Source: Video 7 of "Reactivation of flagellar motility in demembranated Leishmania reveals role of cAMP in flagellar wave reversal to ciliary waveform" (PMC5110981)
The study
The authors strip the membrane from Leishmania donovani promastigotes (wild-type strain AG83) with 0.1% Triton X-100, then add 1.5 mM ATP to restart the flagellum. They use this preparation to test how cyclic AMP and related signalling affect flagellar beating. In Leishmania, waves can travel along the flagellum in either direction, tip to base or base to tip.

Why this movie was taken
It shows one detergent-extracted, ATP-reactivated cell in the presence of 0.5 µM cAMP, filmed immediately after the cAMP was added. Reactivated cells without cAMP are shown in another movie. There is a single panel, in differential interference contrast (40X objective), with no fluorescent marker. Images were acquired at 200 frames per second (5 ms apart) and the stated playback is half real time; the file contains many repeated frames, and no clock is visible in the frames supplied. White arrows added by the authors mark points where waves start. Scale bar 10 µm.

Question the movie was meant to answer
With cAMP present, how does the flagellum beat, where do its waves start and which way do they travel, and how does the cell move?

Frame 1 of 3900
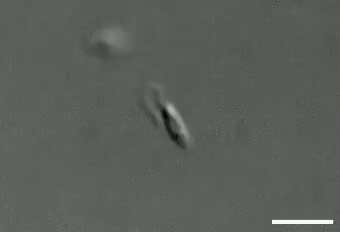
This is a Leishmania promastigote reduced to its motor: a spindle-shaped body, about 8 µm long here, and a single flagellum emerging from the anterior end. Inside the flagellum, a 9+2 axoneme carries dyneins that use ATP to slide neighbouring doublet microtubules, and structural links turn that sliding into bends. A paraflagellar rod runs alongside. In living promastigotes, tip-to-base waves usually pull the cell forward, flagellum first, whereas base-to-tip waves, often asymmetric, reorient it or push it back. Because Triton has stripped the membrane, the cell can no longer set its own ion and nucleotide levels; the added ATP supplies the fuel, and the added cAMP can reach targets that stayed with the axoneme. PKA is the textbook target, but purified L. donovani PKA is activated by purine nucleosides and not by cAMP (PMC10959531), so the receptor may be something else. The test is whether cAMP changes where bends begin and which way they travel.

At this moment the flagellum is strongly bent: it leaves the anterior end, turns through a hairpin, and its distal part runs back beside the body. Such high curvature near the base would fit a large, one-sided bend of the base-to-tip type, but one frame cannot show whether it is moving, and a static curl would look similar. The blurred object nearby is probably another cell out of focus.

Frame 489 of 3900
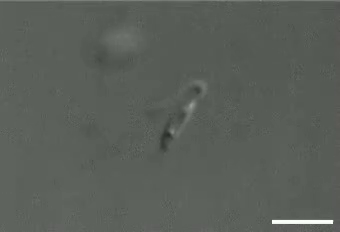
The flagellum is actively beating, and its bends start at the base and travel to the tip, so a static curl is ruled out. From the opening hairpin, a reverse bend forms where the flagellum leaves the body, at the authors' arrow, and moves outward as the hairpin opens. A new hairpin then forms close to the base, and the sequence repeats from a second basal arrow.

The beat is lopsided, with every hairpin folding toward the same flank. In live L. mexicana this lopsidedness is largely a standing curvature with a near-symmetric wave travelling over it (PMC7595685); a one-sided bias in dynein activity would probably produce it here. The body swings about 35–40° away from that flank as the old hairpin opens and the next bend grows at the base, recovers 10–15° as that hairpin moves out, then swings away again, for about 60° net. Its centre shifts by about 1 µm or less. At this scale viscosity dominates and there is no coasting, so an asymmetric stroke mainly rotates the cell.

Base-initiated bending therefore operates in this cell with cAMP present. Attributing it to cAMP requires the cAMP-free comparison.

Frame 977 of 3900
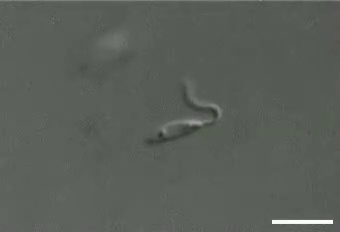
The axoneme keeps launching bends at its base, so beating is sustained rather than a single episode. A tight fold at the anterior end moves outward as the flagellum extends, and it survives as a hook at the tip while a new fold toward the same flank has already formed at the base. By the current frame that new fold has moved slightly out, with a weaker reverse bend distal to it. No bend is seen starting at the tip.

The body keeps rocking with the beat: it swings away from the folding flank mainly as a new basal bend grows, then partly swings back as that bend travels outward. This is probably viscous torque balance, with the body counter-rotating against the flagellum. The swings do not cancel, leaving about 40° of net turning, while the body centre shifts only about 1 µm. The stroke reorients the cell with little propulsion. Persistent one-sidedness suggests a stable bias in dynein activity; whether cAMP sets it remains open.

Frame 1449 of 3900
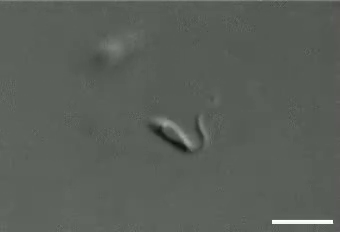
The axoneme completes about two more base-to-tip cycles, repeating nearly the same shapes, as expected of a self-sustaining oscillator in which dynein activity alternates between opposing sides. In each cycle the basal fold moves outward, a shallower reverse bend forms behind it, and the fold becomes a distal hook as the next fold begins at the anterior end. Every main fold is toward the same flank, and no bend is seen starting at the tip.

The body again rotates away from the folding flank as each basal fold forms, and partly recovers as the fold moves out. The last swing is the largest, and net turning is about 55–60° with the body centre displaced by under about 1 µm. This supports the torque-balance explanation and shows a stroke that turns the cell almost in place.

The flagellum now looks short probably because its distal part has left focus, so the beat or cell may be tilting out of plane.

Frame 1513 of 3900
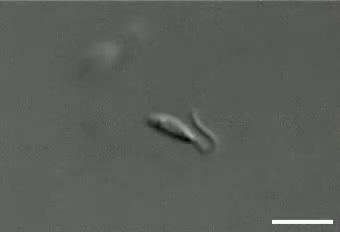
The axoneme is carrying one basal fold outward, about part of a single beat cycle. The fold moves from close to the anterior end to roughly 3–4 µm along the flagellum. The weaker reverse bend ahead of it runs toward the tip and nearly vanishes there, leaving the distal flagellum almost straight. Behind the fold, the proximal flagellum now angles away from the folding flank, so the next reverse bend is starting at the base. Sliding has probably switched to the opposing dyneins there while the earlier bend still travels distally.

The body swings about 10–12° back toward the folding flank as the fold moves out, with almost no displacement, matching the recovery phase described before.

The distal flagellum comes back into view early on, and its traced length is then steady at about 12 µm. This confirms that the apparent shortening was loss of focus, and suggests the beat departs only briefly from one plane.

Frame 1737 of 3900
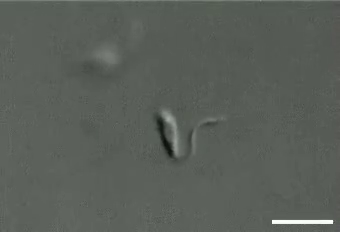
The axoneme finishes one beat and begins the next, confirming the predicted switch: a reverse bend forms at the base and follows the earlier fold outward. As that fold nears the tip and becomes a hook, a new fold toward the same flank appears at the anterior end. It then tightens, while the reverse bend reaches roughly 7–8 µm along the flagellum and the distal hook straightens out. Both bends start at the base, probably because regulated dynein activity alternates between opposing sides there before propagating.

The body first swings about 10° toward the folding flank, then turns about 55° away, fastest as the new basal fold develops. This supports counter-rotation against that fold. As the flagellum extends, the body also moves backward by about 1–1.5 µm and then partly returns, consistent with base-to-tip waves pushing it rearward. Turning still dominates, with about 45° net rotation and only about 1 µm net displacement.

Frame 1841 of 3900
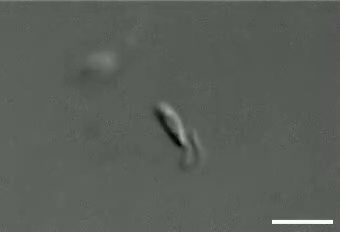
The axoneme is driving its latest basal fold outward, returning to roughly the beat phase seen at frame 1513. The fold moves from just beyond the anterior end to about 3–4 µm along the flagellum, and narrows into a hairpin. The older reverse bend runs off toward the tip, leaving the distal flagellum almost straight and folded back beside the body. By the end, the proximal flagellum angles away from the folding flank, so another reverse bend is starting at the base, probably because opposing dyneins now dominate there.

The body barely changes direction while the fold stays near the base, then swings about 15° toward the folding flank as it leaves, again fitting torque balance. It also shifts roughly 1 µm backward, mostly late, which supports a modest rearward push by base-to-tip waves. Taken with the preceding swing, one beat leaves about 30° of net turning: recovery is only partial, so the asymmetric stroke keeps reorienting the cell.

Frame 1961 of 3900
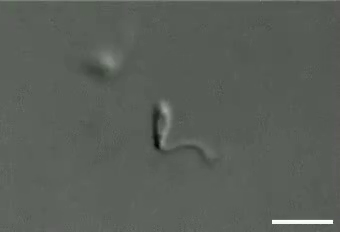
The axoneme carries the reverse bend predicted at frame 1841 outward and starts the next main fold behind it. The reverse bend emerges at the anterior end, where the authors' arrow again marks the base, and reaches about 5 µm along the flagellum. The older fold runs ahead of it, becomes a distal hook and almost flattens. Behind both, the proximal flagellum bends sharply toward the usual flank, probably as the first set of dyneins regains dominance at the base. No bend starts at the tip.

The body first shifts about 1 µm, mostly backward, as the hairpin opens, with little rotation. It then turns about 35° away from the folding flank, fastest as the basal fold sharpens, again fitting counter-rotation. The anterior end sweeps more than 3 µm while the posterior end moves little. This probably combines rotation with lateral push, although weak posterior contact with the glass cannot be excluded.

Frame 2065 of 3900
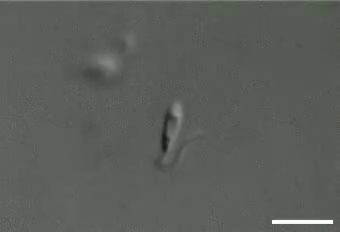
The axoneme carries its latest basal fold outward and returns to nearly the phase seen at frames 1513 and 1841, completing another base-to-tip cycle. The fold moves from the anterior end to about 3 µm along the flagellum and narrows toward a hairpin, while the old distal hook flattens and the reverse bend passes beyond the flagellum's midpoint. By the end, the proximal flagellum again angles away from the folding flank, so the next reverse bend is starting at the base. No bend starts at the tip.

The body first turns nearly 20° further from the folding flank while the fold is still basal, then recovers about 10° as it leaves. With the preceding swing, this beat leaves 40° or slightly more of net turning, probably because the strong basal bend outweighs the weaker reverse stroke. The body also drifts about 1.5 µm, mainly sideways toward the folding flank. Its posterior end moves more than its anterior end, which weakens the earlier idea of posterior contact with the glass.

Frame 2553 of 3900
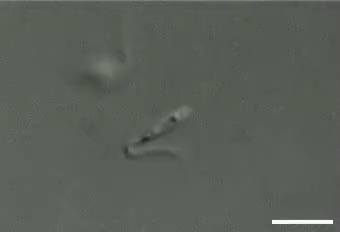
The axoneme completes about two more base-to-tip beats and returns twice to the hairpin phase of frame 2065. In each, the reverse bend emerges at the anterior end as the older fold becomes a distal hook. A new fold toward the same flank then sharpens at the base, pushes the reverse bend ahead of it, and moves about 3 µm outward. No tip-initiated bend is seen. A beat takes about 240–260 file frames. Each exposure is repeated for about ten file frames and exposures are 5 ms apart, so this is about 120–130 ms per beat, or roughly 8 Hz. That is slow, like the base-to-tip beat of live Leishmania (about 5 Hz) and unlike its 20–25 Hz tip-to-base beat (PMC7595685).

The body swings about 25–35° away in each beat as the basal fold forms and recovers roughly 10° as the fold moves out, so each beat leaves about 15–25°. Net turning is about 40–45°, with only about 1 µm displacement of the body centre. The ratchet-like rotation again fits counter-rotation against an unequal stroke. Each beat turns the cell less than the 30–40° estimated for the two before it, so direction is more consistent than step size; small changes in bend amplitude or beat plane could explain this.

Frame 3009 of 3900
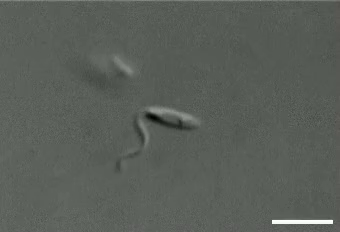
The axoneme completes about one and three-quarter more base-to-tip beats and is still turning the cell. The hairpin moves outward to about 5–6 µm while a reverse bend forms behind it, then a new fold toward the same flank forms at the anterior end and travels out in turn, with another reverse bend following at the authors' arrow. By the current frame another basal fold is forming, with the reverse bend ahead of it and a hook at the tip. No bend starts at the tip.

The body recovers about 10–15° as each fold leaves, but turns away about 40° as each of the next two forms, for nearly 50° net. It shifts about 1.5–2 µm, mainly rearward as the hairpins move out, supporting a weak backward push. The full beat here takes about 260 file frames, near 130 ms, so the oscillator keeps its pace.

The blurred neighbour has a thin projection that keeps changing position, probably a beating flagellum on another reactivated cell.

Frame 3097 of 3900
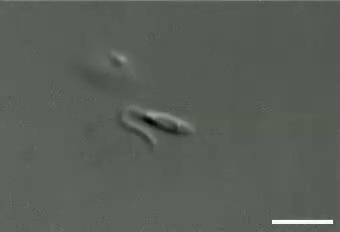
The axoneme carries its new basal fold outward and returns to the hairpin phase seen at frames 2065 and 2553, so the same base-to-tip cycle persists. The fold leaves the anterior end and reaches about 3 µm along the flagellum, pushing the reverse bend ahead of it close to the tip, where the old hook has flattened out. Behind the fold, the proximal flagellum is now almost straight and in line with the body. Sliding has probably relaxed there, before the opposing dyneins take over; the next reverse bend is not yet clear. No bend starts at the tip.

The body first turns about 8° further from the folding flank while the fold is basal, then recovers roughly 4° as it leaves, again fitting unequal counter-rotation. It drifts about 1 µm, partly forward, partly toward that flank, so rearward push is not continuous within a beat.

The two beats since frame 2553 averaged about 270 file frames, or 135 ms. Earlier beats ranged from about 215 to 300, so this is ordinary cycle-to-cycle variation and gives no sign of slowing.

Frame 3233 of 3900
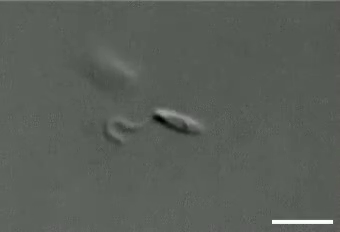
The axoneme now makes the reverse bend that was still missing at frame 3097, then begins another main fold behind it, so both halves of the beat still start at the base. The hairpin moves from about 3 µm to roughly 8 µm along the flagellum and becomes the distal hook, while the reverse bend emerges at the anterior end and follows it to about 4–5 µm. By the end, the proximal flagellum again bends toward the usual flank, probably because the first set of dyneins is regaining dominance there. No bend starts at the tip.

The body swings about 15° toward the folding flank as the reverse bend forms, then turns back by a similar amount, mostly late, as the new fold begins. Each swing opposes the bend growing at the base, as torque balance predicts. Net turning is near zero only because this beat is unfinished. The body also moves about 1.5 µm backward, fairly steadily, supporting rearward push while bends travel outward.

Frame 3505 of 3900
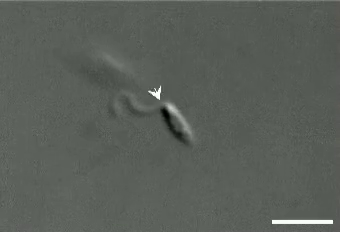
The axoneme completes roughly one more base-to-tip beat. The basal fold that was beginning sharpens at the anterior end, driving the reverse bend toward the tip while the old hook straightens. That fold then becomes a hairpin and travels to about 7 µm as a new reverse bend follows it. At the arrow, the flagellum is again bending toward the usual flank, probably as the first dynein set regains dominance there. No bend starts at the tip.

The body turns about 35° away as the fold forms, recovers about 20° as it leaves, then turns away nearly 20° with the next basal bend. The unequal stroke thus leaves about 30° per beat.

The body centre moves about 1.5 µm, partly forward and partly toward the folding flank, while the fold is basal. It largely returns as the fold travels out. Rearward motion is therefore confined to part of the cycle and nearly cancels over this beat, as expected of a stroke that reorients the cell more than it propels it.

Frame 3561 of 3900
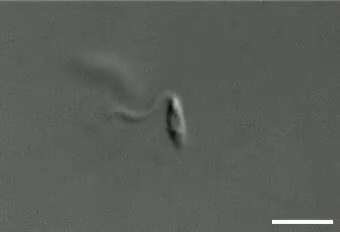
The axoneme is sharpening the basal bend that was just starting at frame 3505, and this is the part of the cycle that turns the cell. The proximal flagellum now arches over the anterior end toward the usual flank, while the reverse bend ahead of it moves from about 4 to 7 µm along the flagellum and the older hook runs to the tip and nearly flattens. The first dynein set has probably become dominant at the base while the earlier bends still propagate distally. No bend starts at the tip. The proximal segment briefly fades and returns, so this is lost contrast rather than a break.

The body turns nearly 30° away from the folding flank in about 30 ms, again as torque balance predicts. Its anterior and posterior ends swing in opposite directions, with the centre displaced by under about 1 µm. That is free pivoting, which further weakens the idea that the posterior end is held by the glass.

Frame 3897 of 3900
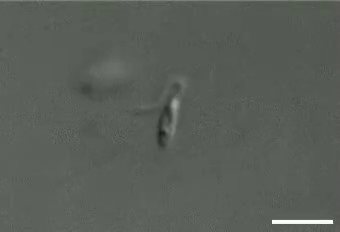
The axoneme completes a little more than one further base-to-tip beat, so the same pattern holds to the end of the movie. The basal fold tightens into a hairpin and travels outward. At the authors' arrow a reverse bend emerges behind it, and the hairpin becomes a distal hook. The flagellum then leaves the anterior end sharply toward the usual flank, and the next fold has grown into a hairpin by the end. No bend starts at the tip.

The body turns about 8° away, recovers nearly 20° as the hairpin leaves, turns about 45° away as the next fold forms, then recovers about 10°. Its centre moves back and forth by only 1–1.5 µm, so net turning again exceeds travel.

With cAMP present, this cell therefore beats asymmetrically from its base and reorients almost in place. The study's cAMP-free reactivated cell does the opposite: its near-symmetric waves run tip to base. That contrast, one cell against another, fits a cAMP effect without proving it. The receptor is unknown. L. donovani PKA does not respond to cAMP in purified form (PMC10959531), so another cAMP-binding protein left on the axoneme is as likely a guess.

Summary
ATP-driven dyneins slide doublet microtubules in this demembranated *Leishmania* axoneme, and structural links turn the sliding into bends. The motor therefore works without an intact membrane. Each 5 ms exposure is repeated for about ten file frames, so the movie covers about 2 s. By frame 489, bends were arising at the flagellar base and travelling to the tip, and this continued to frame 3897. Each cycle made a strong fold toward one flank, then a weaker reverse bend (clear at 1513–1737 and 1841–2065), probably as opposing dyneins alternated. Cycles took roughly 215–300 file frames, averaging 260 (130 ms, near 8 Hz), so 14–15 beats occurred. As each fold formed, the body swung away from it; as the fold left, the body only partly recovered, as viscous torque balance predicts for an unequal stroke. Net turning reached about 140° by frame 1513, 220° by 2065, 310° by 3097 and 400° by 3897, just over a full turn. The body centre ended only about 1.5 µm from its starting position.

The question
The movie clearly answers the descriptive question for this one cell. With cAMP present, the flagellum beats repeatedly and asymmetrically. Both the main and reverse bends start at the base, where the authors' arrows point, and run to the tip; I saw no tip-initiated bend. The cell rotates almost in place, shuttling about 1–2 µm within beats. Frames 489, 1513–1841, 1961–2065 and 3505–3897 show this best. In the study's cAMP-free reactivated cell the waves are near-symmetric, run tip to base at roughly 17 Hz, and carry the cell flagellum first. The difference fits a cAMP effect, and raising cAMP with a phosphodiesterase inhibitor also favours base-to-tip beating in live *Leishmania* (PMC12637542). This movie alone does not prove it: it contains no cAMP-free period, other focused cells or kinase test. The receptor is open, because purified *L. donovani* PKA is activated by nucleosides and not by cAMP (PMC10959531).

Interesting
First, every main fold lies on the same side of the body, even through a full turn, so the cell apparently does not roll over. Live *L. mexicana* also has a fixed beat polarity, and keeps it after losing most of the paraflagellar rod (PMC7595685). An asymmetry within the axoneme is therefore the likelier cause, although a nearby surface could help to stop rolling. The observation is strong; the cause is uncertain. Mark the rod or axoneme in demembranated cells and film far from glass.

Second, turning is ratchet-like, about 10–40° per beat with partial recovery. Standing curvature plus a near-symmetric wave, as measured in live *L. mexicana* (PMC7595685), is the leading explanation; truly unequal strokes are the alternative. Outer dynein arms are needed for this asymmetry in live cells (PMC12637542). I am fairly confident of the ratchet, less of its source. Decompose traced waveforms here, predict rotation with resistive-force theory, and reactivate outer-arm mutants with cAMP.

Third, turning per beat and cycle length vary while bend direction does not. Initiation site may be controlled separately from amplitude and timing, but beat-plane tilt could contribute; confidence is low. Test with three-dimensional imaging and ATP and cAMP titrations, comparing cAMP with inosine, which activates *Leishmania* PKA.

